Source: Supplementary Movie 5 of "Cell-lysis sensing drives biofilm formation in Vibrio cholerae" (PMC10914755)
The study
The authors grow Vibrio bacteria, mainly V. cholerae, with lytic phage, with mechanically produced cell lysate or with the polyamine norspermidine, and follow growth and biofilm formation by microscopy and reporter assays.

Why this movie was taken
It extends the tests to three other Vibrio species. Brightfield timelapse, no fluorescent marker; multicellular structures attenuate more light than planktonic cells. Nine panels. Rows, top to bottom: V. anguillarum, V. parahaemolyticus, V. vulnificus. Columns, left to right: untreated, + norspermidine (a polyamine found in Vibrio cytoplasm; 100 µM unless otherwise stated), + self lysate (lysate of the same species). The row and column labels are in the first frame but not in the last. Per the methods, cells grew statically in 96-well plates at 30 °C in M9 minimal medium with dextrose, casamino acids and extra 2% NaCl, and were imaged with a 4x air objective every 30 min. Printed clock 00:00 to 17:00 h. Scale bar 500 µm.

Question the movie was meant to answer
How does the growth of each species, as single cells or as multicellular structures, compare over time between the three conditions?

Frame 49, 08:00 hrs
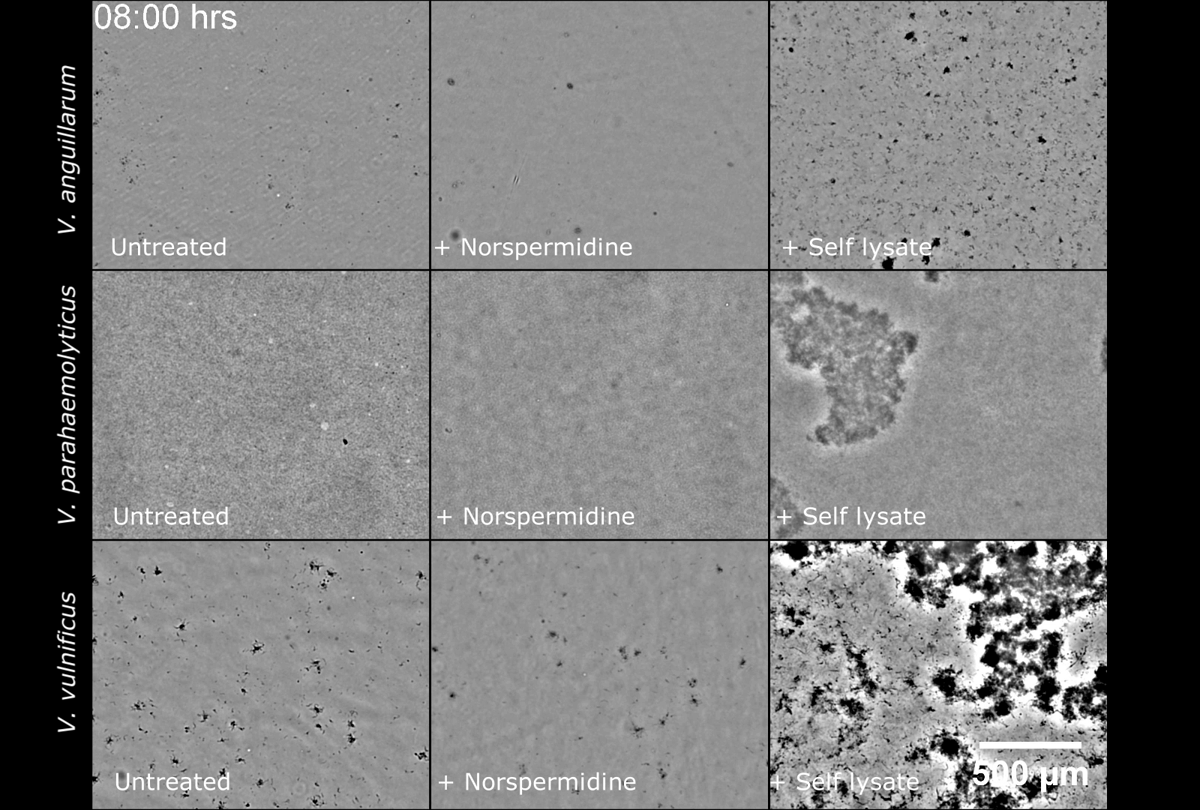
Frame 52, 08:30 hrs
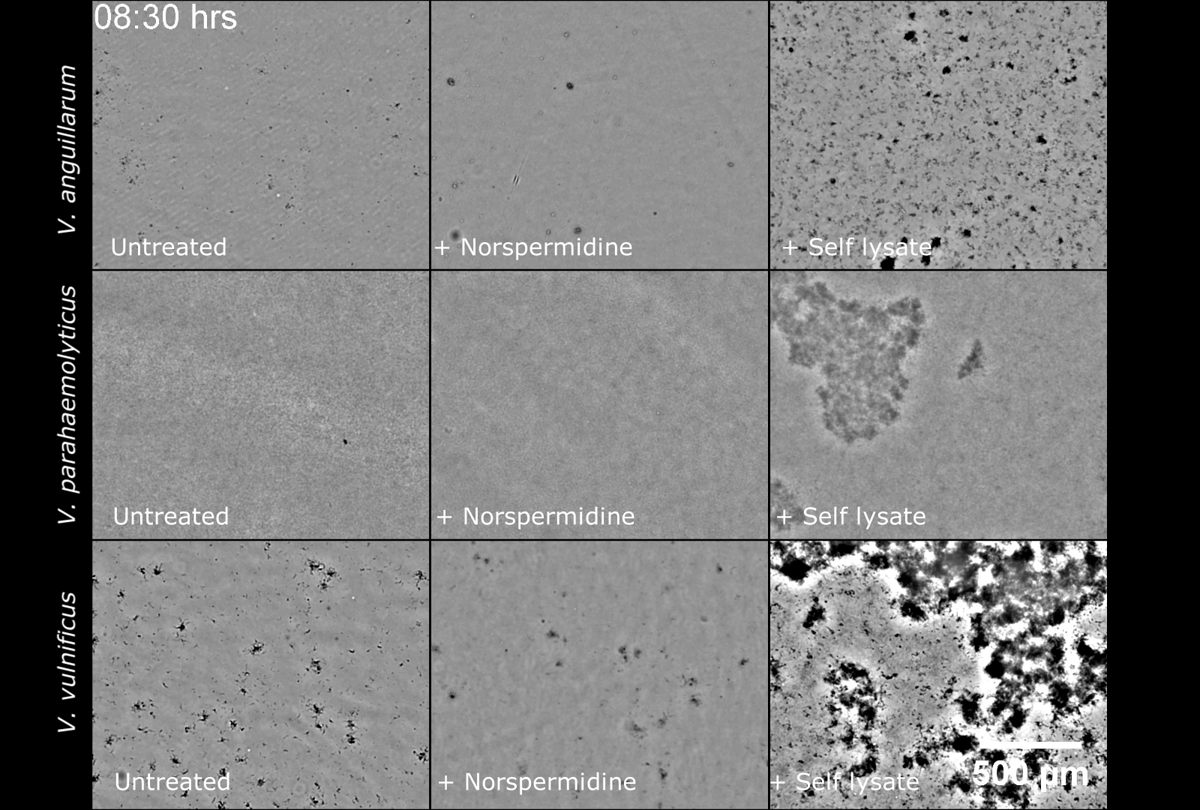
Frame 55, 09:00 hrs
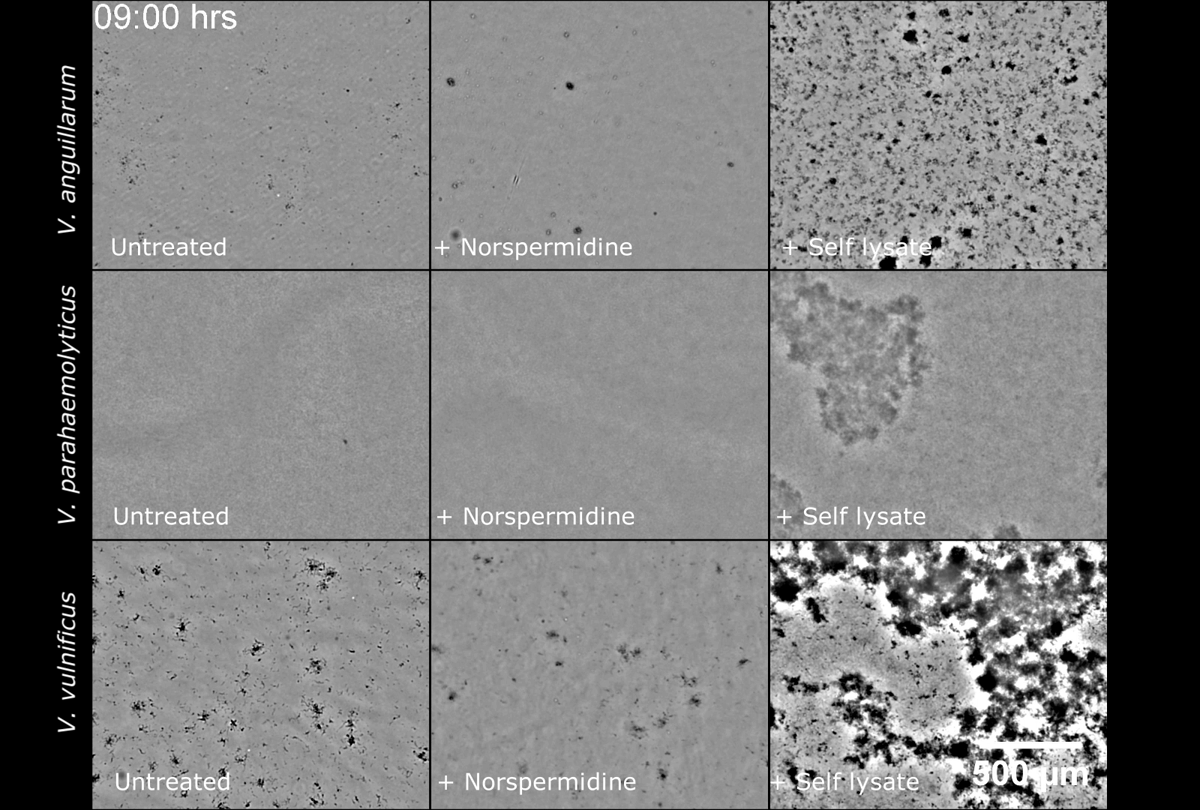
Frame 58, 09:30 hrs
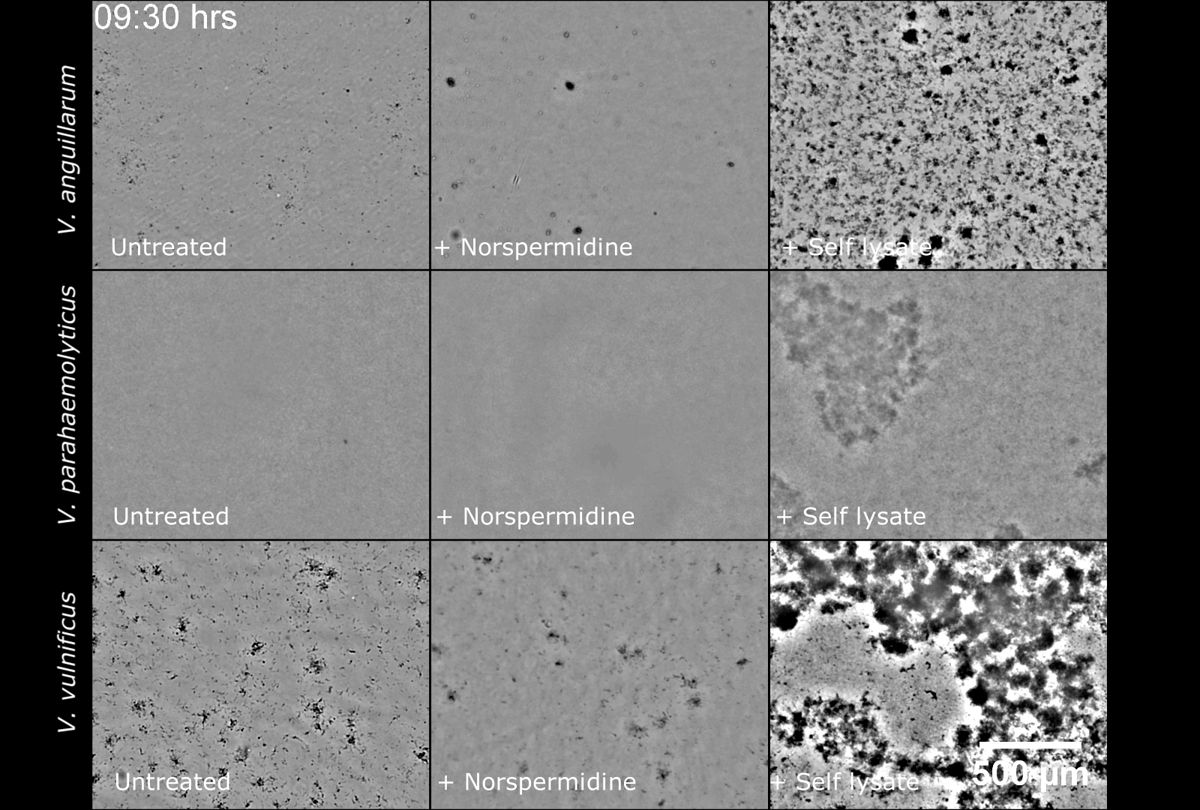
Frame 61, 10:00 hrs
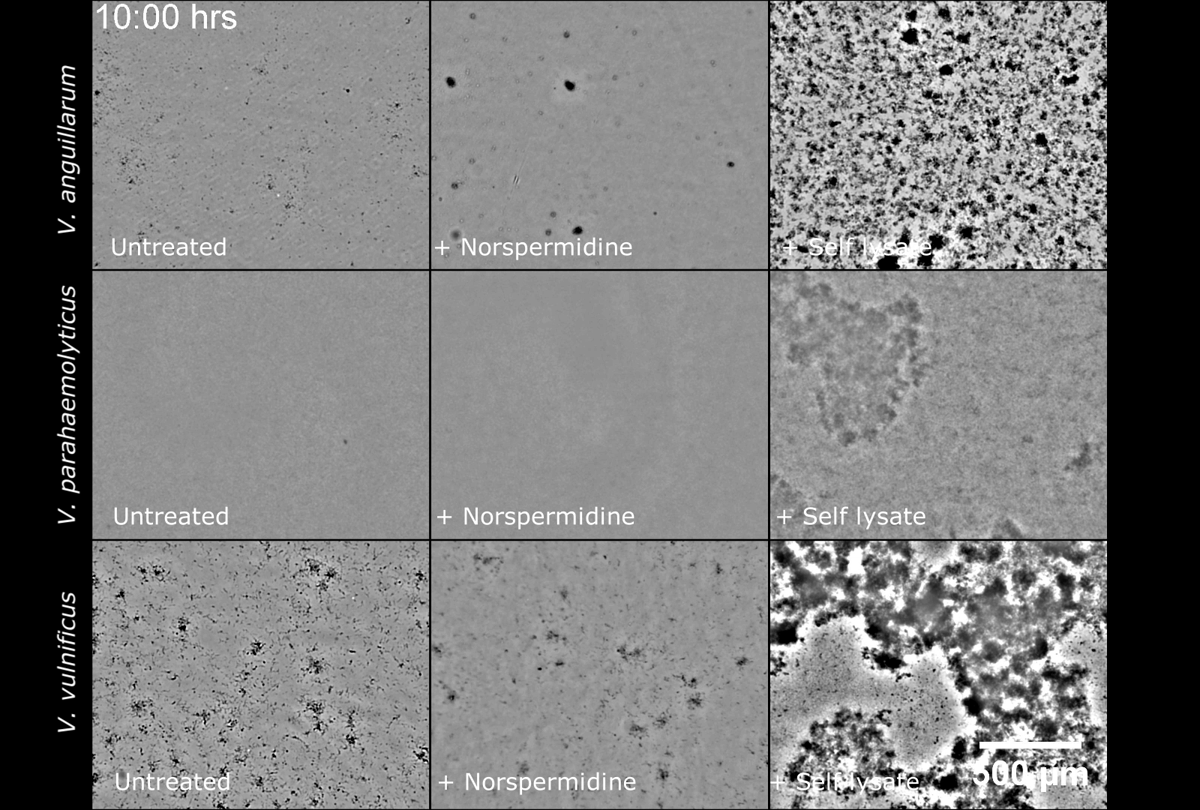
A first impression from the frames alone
A connected mat slides and deforms across the surface, tears open behind its moving part, then stops. Seen: clumps keep their arrangement while the bank moves up to about 100 µm per 30 minutes. Movement is uneven: one part advances several times farther than the opposite side, an opening widens at the far margin and narrows into a crack, and motion almost ceases by about 12:00. Division cannot relocate biomass at this rate. Inference: the mat may behave as an elastic sheet under internal tension, pulled through matrix contacts and held at uneven anchors. Slow flow pushing a weakly attached layer is the main alternative, but uniform flow alone does not easily explain the local compression and tearing.

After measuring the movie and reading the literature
Loose bacterial raft slides, then stops
In one well, a connected layer of Vibrio vulnificus clumps grown with its own cell debris slid by up to about 100 micrometres per half hour and then stopped; the measurements show no clear stretching or tearing, and what moved it was not tested.

What moved this layer cannot be decided from the file: there are no beads, no undisturbed plate and only half-hour images. One test of plate jolts, a shared direction of motion between wells, came out negative. What follows is from one V. vulnificus lysate well.

The motion is real. With its own lysate V. vulnificus forms clumps that join into a bank. Its median speed is 54-82 µm per 30 min at 8-9 h, near 100 µm on the fast side, falling to 12 µm at 11.5 h and 4 µm at 12.5 h. The arrangement of clumps is securely kept from about 9 h. At 10 h the left side moves about three times as far down as the right. A comparison panel that shares later stage jumps is nearly still from 8.5 to 12 h, so this is not drift.

Stretching and tearing are not supported after 9.5 h. Tracked points (149) moved 98-333 µm while distances between them changed by a median of -2.5%; 8,248 of 9,872 pairs shortened and 81 lengthened by more than 5%. The top opening comes in from outside the frame with the mat, and its lips part by about 17 µm before approaching again. The right opening is floor left behind at an edge whose far side is unseen. Compression is modest: the typical value is close to the noise of the stopped mat, and only the most compressed patches stand clear. Against this, images at 8.0-8.5 h give positive strain, so early stretching is not excluded.

A loosely attached raft carried by liquid motion is my preferred cause, at about 55%. A free V. anguillarum clump in the same movie seems to jump 795 and 644 µm while two attached colonies stay put. Clumps in both V. vulnificus wells without lysate wander, and V. parahaemolyticus flocs with lysate gather and stop. The study used a plate reader. Yet the mat keeps one heading and slows smoothly, which convection, growth from outside the view or contraction would also give.

None of three V. cholerae movies shows a sliding mat, though none tests V. vulnificus. The paper shows the end state in Fig. 5C and reports millimetre-scale communities, but the passages read do not mention the sliding. The nearest known case is Flavobacterium microcolonies that migrate, merge and stop. What is left is a V. vulnificus example with an unknown driver, and a caution that biomass in a fixed field can arrive by transport.

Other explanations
1. Elastic sheet under internal tension, with tearing (first reader). About 12%. For: bank and island converge; most internal distances shrink; early positive strain at 8.0-8.5 h. Against: median shrinkage 2.5% while points travel 98-333 µm; the top opening is carried in from outside the field. A contracting region outside the field is not excluded.
2. Growth outside the field pushing the bank. About 18%. For: steady heading, smooth slowing, patches compressed along the motion (|cos| 0.71-0.97 for the strongly compressed ones). Against: the right edge retreats and exposes floor, and there is little expansion inside the field. Not testable beyond the frame.
3. Active movement by pili or other motility. About 10%. For: 80 µm/30 min is 0.045 µm/s, close to the 0.031 µm/s mean and 0.075 µm/s top speed of Flavobacterium microcolonies. Against: no direct evidence; untested (no mutant or inhibitor).
4. Stage drift, registration or display artefact. About 3%. Against: the field is non-uniform and the comparison panel is nearly still at 8.5-12 h.

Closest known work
Nearest: PMC8481357 (opened by keyword): Flavobacterium johnsoniae biofilm-like microcolonies form, migrate, merge, then stop. Same sequence and similar speed; differs in species, in being round microcolonies up to about 100 µm instead of a millimetre sheet, and in a gliding mechanism shown there. It also cites moving P. aeruginosa microcolonies. What is left as new: the same kind of sequence in a V. vulnificus sheet grown with lysate, driver unknown.
PMC5913241 (opened by keyword): V. vulnificus auto-aggregation, and fragile biofilms under flow without the Tad pilus; makes weak anchoring plausible, no raft motion in passages read.
PMC6351105 (opened by keyword): V. cholerae aggregation without division, in agitated cultures; no sliding sheet in passages read.
PMC13251385 (opened by keyword): same brightfield plate-reader method with robotic transfer and jitter registration; no sliding mat in passages read.
Abstract only, not opened: PMC7746683, PMC4070908.

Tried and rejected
Shared heading between wells as a sign of plate jolts: not found. Bulk compression: my first figures were near the noise floor of the arrested mat, so the claim is narrowed to the most compressed patches. My earlier five-point length test (9 of 10 pairs shorter) is replaced by 149 points. Gap specks as floor or liquid markers: match 0.27-0.73 at 10.0-10.5 h against 0.92-0.96 for the mat, so no velocity. Gap areas after 12 h: unreliable because gaps fill with dark cells. Apparent slides at 13-16 h: stage jumps. Whole-panel zeros in the V. vulnificus wells without lysate reflect fixed texture, not still clumps. Literature search on plate-motion gathering: nothing useful.

